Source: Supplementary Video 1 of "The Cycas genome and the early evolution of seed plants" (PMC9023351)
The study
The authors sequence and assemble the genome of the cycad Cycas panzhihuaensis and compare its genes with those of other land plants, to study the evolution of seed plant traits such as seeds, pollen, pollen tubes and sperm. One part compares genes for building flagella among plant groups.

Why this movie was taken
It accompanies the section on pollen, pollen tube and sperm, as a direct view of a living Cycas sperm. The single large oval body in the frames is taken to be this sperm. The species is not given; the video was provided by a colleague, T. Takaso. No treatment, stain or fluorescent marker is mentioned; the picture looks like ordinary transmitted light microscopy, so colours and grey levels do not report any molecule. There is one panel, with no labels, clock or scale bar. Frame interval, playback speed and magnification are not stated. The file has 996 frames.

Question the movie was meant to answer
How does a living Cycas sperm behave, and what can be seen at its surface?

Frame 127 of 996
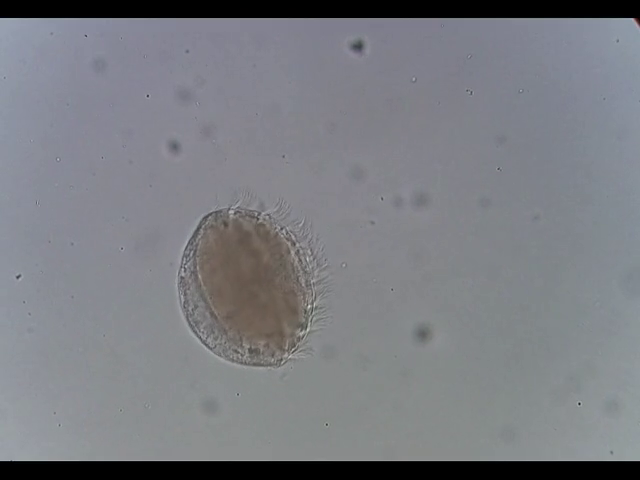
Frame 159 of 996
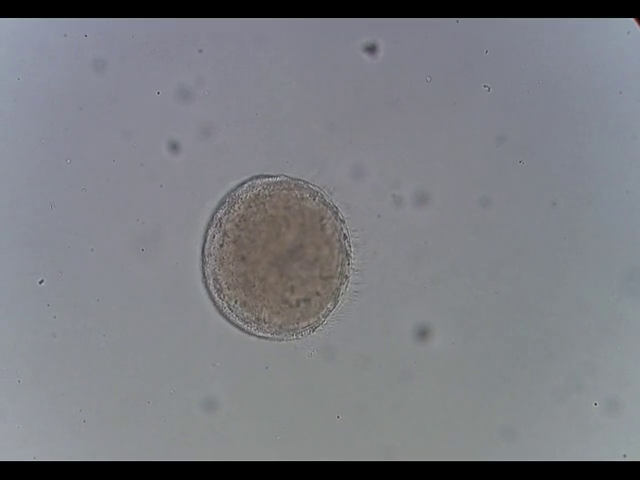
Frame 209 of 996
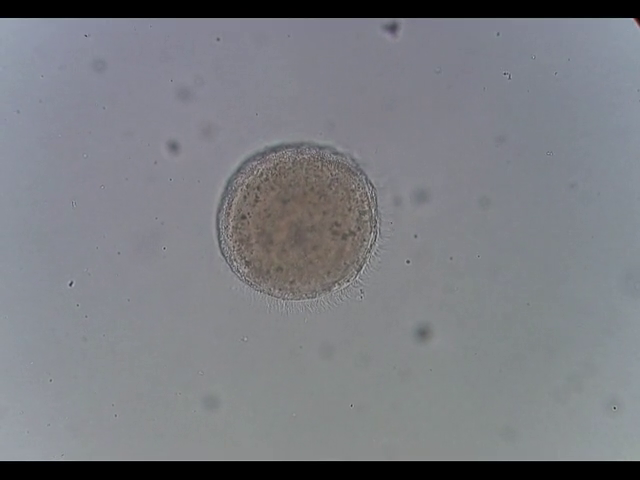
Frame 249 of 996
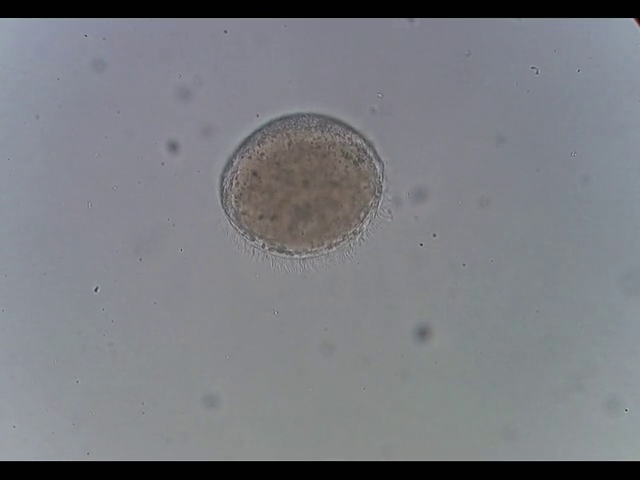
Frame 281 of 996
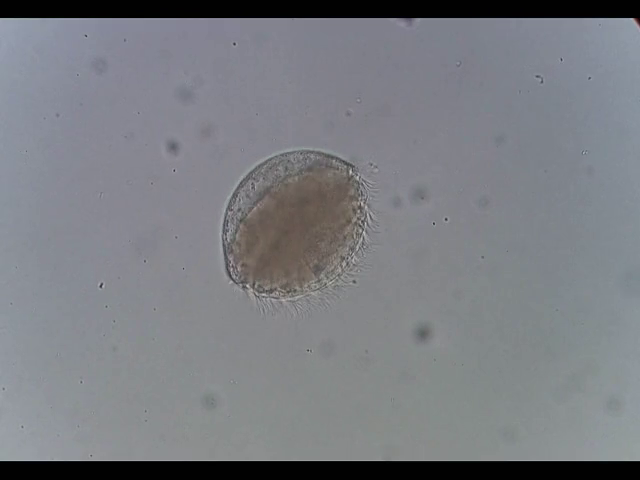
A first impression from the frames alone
One steady, off-axis swimming velocity fixed in the body could explain the bursts, the oblique runs and the dome-first drift together. Seen: the five fast runs lie about 40-50 degrees from the front, but the side alternates. When the front goes from facing us to facing away (about 119-127, 427-451, 796-824), the path is counterclockwise of the front. When it returns from far to near (about 256-285, 625-654), the path is clockwise of it. Inference: a velocity fixed in the body and tilted from the front-rear axis would flip sides in this way as the body turns over. Its projected speed would peak when the velocity, not the visible axis, lies in the image plane. The runs near 281 and 641 could then peak before exact side view without any change in thrust. The same vector could appear dome-first while the front is nearly along the line of sight. The summary treats the early peaks as evidence that foreshortening is not enough; that holds for on-axis thrust but not clearly for off-axis thrust. If correct, the sperm may not sprint or reverse at all.

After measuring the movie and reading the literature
One Cycas sperm swims obliquely, not steadily
In one filmed cycad sperm all five fast runs go about 40-50 degrees off the front-rear axis, which a push fixed obliquely in the body can explain along with the rear-first drift, but four of the five runs are too fast for that push to be constant in strength.

What cannot be tested comes first: depth, beat rate and chamber height are not recorded, so true 3D speed and cause stay open, and there is one cell.

A cycad sperm is a broad, dome-backed cell whose front carries a spiral band of many flagella. Here it turns over again and again, showing coil, side and dome. The first reader saw that its fast runs are oblique, on alternating sides, and proposed one steady velocity fixed in the body and tilted from the axis.

The observation holds in 5 of 5 runs. With background drift removed, the path leaves the front by +51, -48, +39, -40 and +38 degrees, the sign set by whether the front turns away from us or towards us. In 3 of 3 complete rear-facing phases the cell drifts dome-first at about 1.7 px per distinct frame. Distant particles do not speed up consistently in the runs.

The direction part of the idea does well. On-axis thrust of any strength reaches only R2 0.47. A steady velocity fixed about 41 degrees off axis, with smooth spin fitted to image rotation, explains 76% of squared velocity and is rear-first in 92% of the frames where the cell is. A fit without spin data came close to the measured rotation in both front-near windows. So reversed thrust is not needed.

The steadiness part fails. The fit cannot exceed 3.45 px per frame, yet 4 of 5 runs reach 5.0-6.2, and both early peaks are predicted late. A velocity big enough for the runs would force about 3.0 when the dome faces us; 1.74 is seen, with 33 of 33 frames below their minimum. Simulated steady swimmers left about 3% unexplained, the real cell 14-17%. Turning quickens in the runs, and letting speed follow it lifts R2 to 0.83.

Some results count against my reading. Rear-first speed is underpredicted, more so by the scaled model; spin misfit is as large as the spin; one far window disagrees in sign; the fits are in-sample. Front signs were set by eye.

The best reading is an oblique swimmer whose translation and turning rise together at turn-over. Harder beating or release from a glass wall could do this; a simple pose-slowing model fitted badly, but the wall is not excluded. The source paper reports only that the sperm swims. Oblique, helical swimming is known in Tetrahymena, Chlamydomonas and simulations. What is left as new is the measured angle for one cycad sperm. Two-view tracking in a deep chamber would decide.

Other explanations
1. One perfectly steady oblique velocity and rotation (the first reader's idea): directions and rear-first phases fit; burst size in 4 of 5 runs, early peaks in 2 of 2 far-to-near runs, rear-facing speed and changing turn rate do not. Simulated rigid swimmers, fed as clean trajectories with added noise and not through the segmentation, left 2.5-3.5% unexplained; the real cell left 14-17% across shape, drift and centre-offset choices. For it: front-near slow phases are allowed (minimum 0.70, seen 0.68, though 41% of those 51 frames fall below their minimum), and the slowest run (3.8) is near the cap. About 12%.
2. On-axis thrust with foreshortening or sprints: cannot make the lateral motion, about half of squared velocity (R2 0.16 steady, 0.47 variable). Under 5%.
3. Rolling on one wall, or centroid offset from the rotation centre: on-axis velocity plus both reaches R2 0.47; an offset only lowers the steady model's unexplained part from 16% to 14%. Under 5% as the sole cause.
4. A wall holding back an otherwise steady oblique swimmer when end-on, released at the turn: fits the abrupt near-to-far onset and 5.2 vs 1.7 px/frame at tilt 60-75 deg for near-to-far vs far-to-near (10 vs 30 frames). It cannot be separated from a real rise in thrust because z is unknown. A pose-dependent slowing model gave negative gains and the wrong front-near spin, which speaks against the simplest form. About 35%, as one version of the best explanation.
5. Bulk flow or time-base artefact: rejected.

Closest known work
Nearest: PMC8531007 (opened, passages): Tetrahymena tracked in 3D swims on a right-handed helix while rolling. Same: a ciliated cell that rotates as it travels obliquely. Differs: true 3D, a ciliate, no Cycas.
PMC8187229 (opened, passages): simulated multi-ciliated spheres; chiral metachronal beating generically gives helices, mostly with helix angle under 45 deg.
PMC7617974 (opened, passages): Chlamydomonas helical swimming needs nonplanar beating and broken symmetry.
PMC9726676 (opened, passages) and PMC6305574 (opened, passages): fluids in which Cycas/cycad sperm swim; no swimming kinematics in passages read.
PMC8115329 (opened, passages): motile-sperm gene in cycads and ginkgo; no kinematics seen.
PMC3794946 and PMC6284593 (abstracts only): ciliates slowed or sliding at interfaces, relevant to the wall rival.
Left as new: a measured path-to-axis angle and rear-first drift for one cycad sperm. Searches found no such measurement, but older and non-open cycad literature, including Takaso et al. 2013, was not read.

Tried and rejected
First segmentation gave no output and no saved masks, apparently a timeout. Brown-core offset as a direction cue was too small and biased, so core aspect ratio and minor-axis direction were used, with front sign and near/far labels set by eye from dome, cilia and coil. Pivot, rolling and on-axis regressions gave R2 0.16-0.47; purely descriptive terms scaled by turning rate reached 0.61. A fixed oblique direction with constant spin and free gain needed negative gain at times (R2 0.745). A pose-dependent gain gave R2 0.80 but negative gains and the wrong front-near spin. Spin by polar registration is fair with the coil in view (correlation 0.2-0.56) but weak in the far phases (0.1-0.35), with changing sign.

